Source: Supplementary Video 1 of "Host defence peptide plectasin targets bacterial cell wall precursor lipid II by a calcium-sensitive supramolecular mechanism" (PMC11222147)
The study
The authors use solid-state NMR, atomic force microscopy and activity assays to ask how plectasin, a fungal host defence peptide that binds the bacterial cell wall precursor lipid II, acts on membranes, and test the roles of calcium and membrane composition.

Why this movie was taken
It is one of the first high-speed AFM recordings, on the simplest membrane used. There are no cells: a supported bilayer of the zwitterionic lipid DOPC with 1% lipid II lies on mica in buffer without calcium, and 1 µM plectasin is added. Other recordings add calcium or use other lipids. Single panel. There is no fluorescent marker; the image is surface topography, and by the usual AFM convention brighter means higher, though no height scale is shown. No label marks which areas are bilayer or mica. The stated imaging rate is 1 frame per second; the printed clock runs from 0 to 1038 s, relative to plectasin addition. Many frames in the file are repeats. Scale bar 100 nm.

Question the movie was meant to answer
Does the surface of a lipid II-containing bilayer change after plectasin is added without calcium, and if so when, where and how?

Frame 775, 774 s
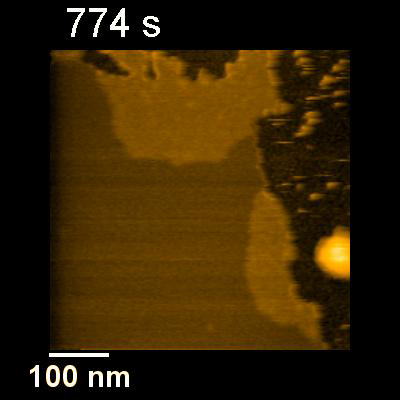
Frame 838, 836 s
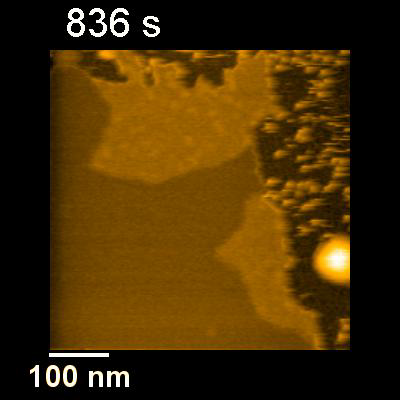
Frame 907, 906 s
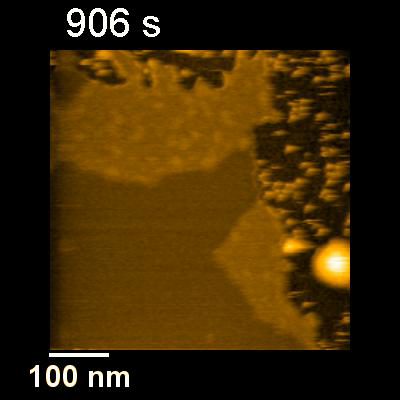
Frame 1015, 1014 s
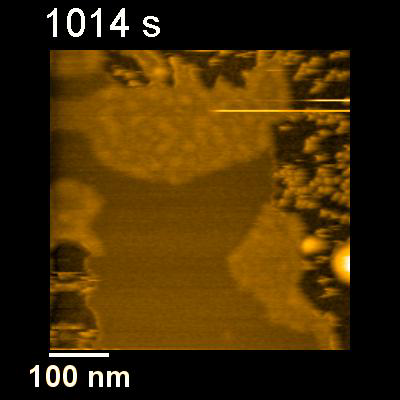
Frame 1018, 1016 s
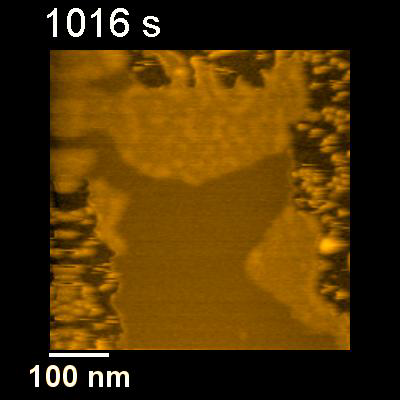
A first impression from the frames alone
Texture goes from sparse dots to a dense, mesh-like pattern. Seen: bumps begin faint and sparse at about 770 s, are separate round dots at about 830-890 s, and by about 1008-1038 s are crowded, with some looking elongated or joined into short worm-like ridges. The domain's outline is nearly steady over the last part, so internal packing continues after outward growth has almost stopped. Inference: this could be oligomers condensing within a loosely enriched layer, heading toward a network or lattice, which would separate recruitment from ordering in time. The shifts of view after 1010 s and scan stretching could produce some of the elongation, so frames up to about 1008 s are the safer evidence.

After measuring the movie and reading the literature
Smooth antibiotic sheet turns bumpy late
In one recording, both visible sheets that the antibiotic plectasin formed on a lipid II membrane stayed smooth for about twelve minutes and then grew small mobile bumps, while particles gathered on the bare mica beside them; the cause is untested and no mesh or lattice could be shown.

What could not be tested comes first. Height images do not say what the bumps are made of, and there is one recording of this condition, with no washout and no particle-free control. Cause and mechanism are therefore open.

Plectasin binds the cell wall precursor lipid II and forms raised sheets on membranes. In this calcium-free DOPC movie, 2 of 2 sheets measured went from smooth to bumpy. In the corner sheet raw roughness rose 2.7-fold after about 720 s while raw bilayer roughness stayed flat. Dots went from at most two to about eleven per (100 nm)^2 by 865 s. They persist between decoded frames and fade over 16-30 s, so they are mobile. Persistence is not above bilayer before about 831-861 s, so the first reader's start at 770 s rests on counts and roughness alone.

The mesh is not supported. Number and spacing are flat after 865 s, and growing area follows growing height. Aspect ratio stays flat and matches random fields with the same spectrum. One measure leans the other way: objects are fewer than random in 5 of 5 windows, so slight merging is not excluded. Oblique grain appears only after the view moved.

Older and newer parts of the sheet roughen together in 5 of 5 windows from 785 to 865 s. That argues for a shared clock rather than local ageing. In 3 of 3 later windows the newer part is 11-13% smoother, so local age, or the image edge, may add something. Particles accumulate on the mica in the same period; coverage follows roughness in 3 of 4 zones and runs opposite in the fourth. Either the sheet changes as plectasin keeps arriving, or mica-type aggregates settle on it but not on bare bilayer. I favour the first only slightly (45% against 35%).

Other movies do not repeat it, 0 of 5. The EDTA movie is smooth but ends at 222 s. Both calcium-free DOPC/DOPG movies are irregular from the start, and later fill in.

The nearest paper is the source itself. Its text reports an inward-growing ~2 nm sheet for this movie; its Extended Data Fig. 7A shows the mottled end state without comment; and Fig. 4h,i shows a loose, uneven calcium-free layer on DOPC/DOPG. What remains new is the measured delay on DOPC, in one movie. A longer calcium-free DOPC repeat, with washout once the sheet has formed, would separate the explanations.

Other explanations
(1) The aggregates that land on mica also settle on the sheet, ~35%. For: mica particles build up from ~725-770 s; coverage follows roughness in 3 of 4 mica zones (r = 0.90-0.98); similar persistence (2-s correlation 0.31-0.54 on mica). Against: the fourth zone is opposite (r = -0.89); all are monotonic trends, so r is weak; no such bumps seen on bare bilayer. Not separable without a composition label. (2) Local ordering of oligomers in an ageing film, ~15%. For: smooth stage comes first; newer area 11-13% smoother in 3 of 3 late windows; objects fewer than random in 5 of 5 windows. Against: old and new areas equal in 5 of 5 earlier windows; spacing and aspect ratio flat; no order detected. (3) Tip, force or display change revealing older texture, ~5%. For: contrast and mica texture change at ~700-740 s and the normalising step falls. Against: raw roughness rises for 250 s afterwards, bilayer in the same frames is flat, and the edge gets no sharper (4.2-4.6 px to 4.6-6.2 px), though late edges may be widened by mica particles. (4) Scan distortion: likely for the oblique grain after 1010 s, not for the bumps.

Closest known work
Nearest: PMC11222147 (the source; opened, checks, figures 5, 24): same loose, dynamic, bumpy layer without Ca, but in DOPC/DOPG; its DOPC panel at 1039 s already shows the mottling. Left as new: only the measured delay between smooth sheet and bumps on DOPC, in one movie. PMC13139365 (NZ2114; opened passages): small dynamic oligomers without Ca, dense sheets with Ca, DOPC/DOPG; no smooth-to-bumpy sequence in those passages. PMC9365693 (teixobactin; opened passages): stepwise assembly of fibrils into sheets that sink; different morphology. PMC11440642 (N-alkylamide 3d; opened passages): sphere-shaped aggregates settle on membrane and the agent also grows on mica; closest analogue of rival 1. PMC10328936 and PMC7725780: search results only, not opened.

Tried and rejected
Euler-number test with phase-randomised windows: biased by window edges even in smooth frames; replaced by random fields in the real mask. Rising persistence with time: 0.32 to 0.56 in a check but not monotonic in a fixed window (0.58, 0.41, 0.38, 0.59, 0.40, 0.41), so not claimed; the 0.58 at 785 s conflicts with 0.14 in the masked test and may include the domain boundary. Fall of domain height from 0.70 to 0.40 of bilayer (ratio of a check columns): mostly disappears for the corner domain with nearby bilayer as reference (0.57-0.67 to 0.52-0.66), but a smaller fall remains in the right domain. EDTA ROIs crossing the panel edge, redone in a check. Roughness before ~640 s in a check includes domain edges and is not used. By eye the right domain looked smooth although its density rises, so its bumps are fainter. My earlier draft said bumps were added on an unchanged base; the ranges overlap, so that is withdrawn.

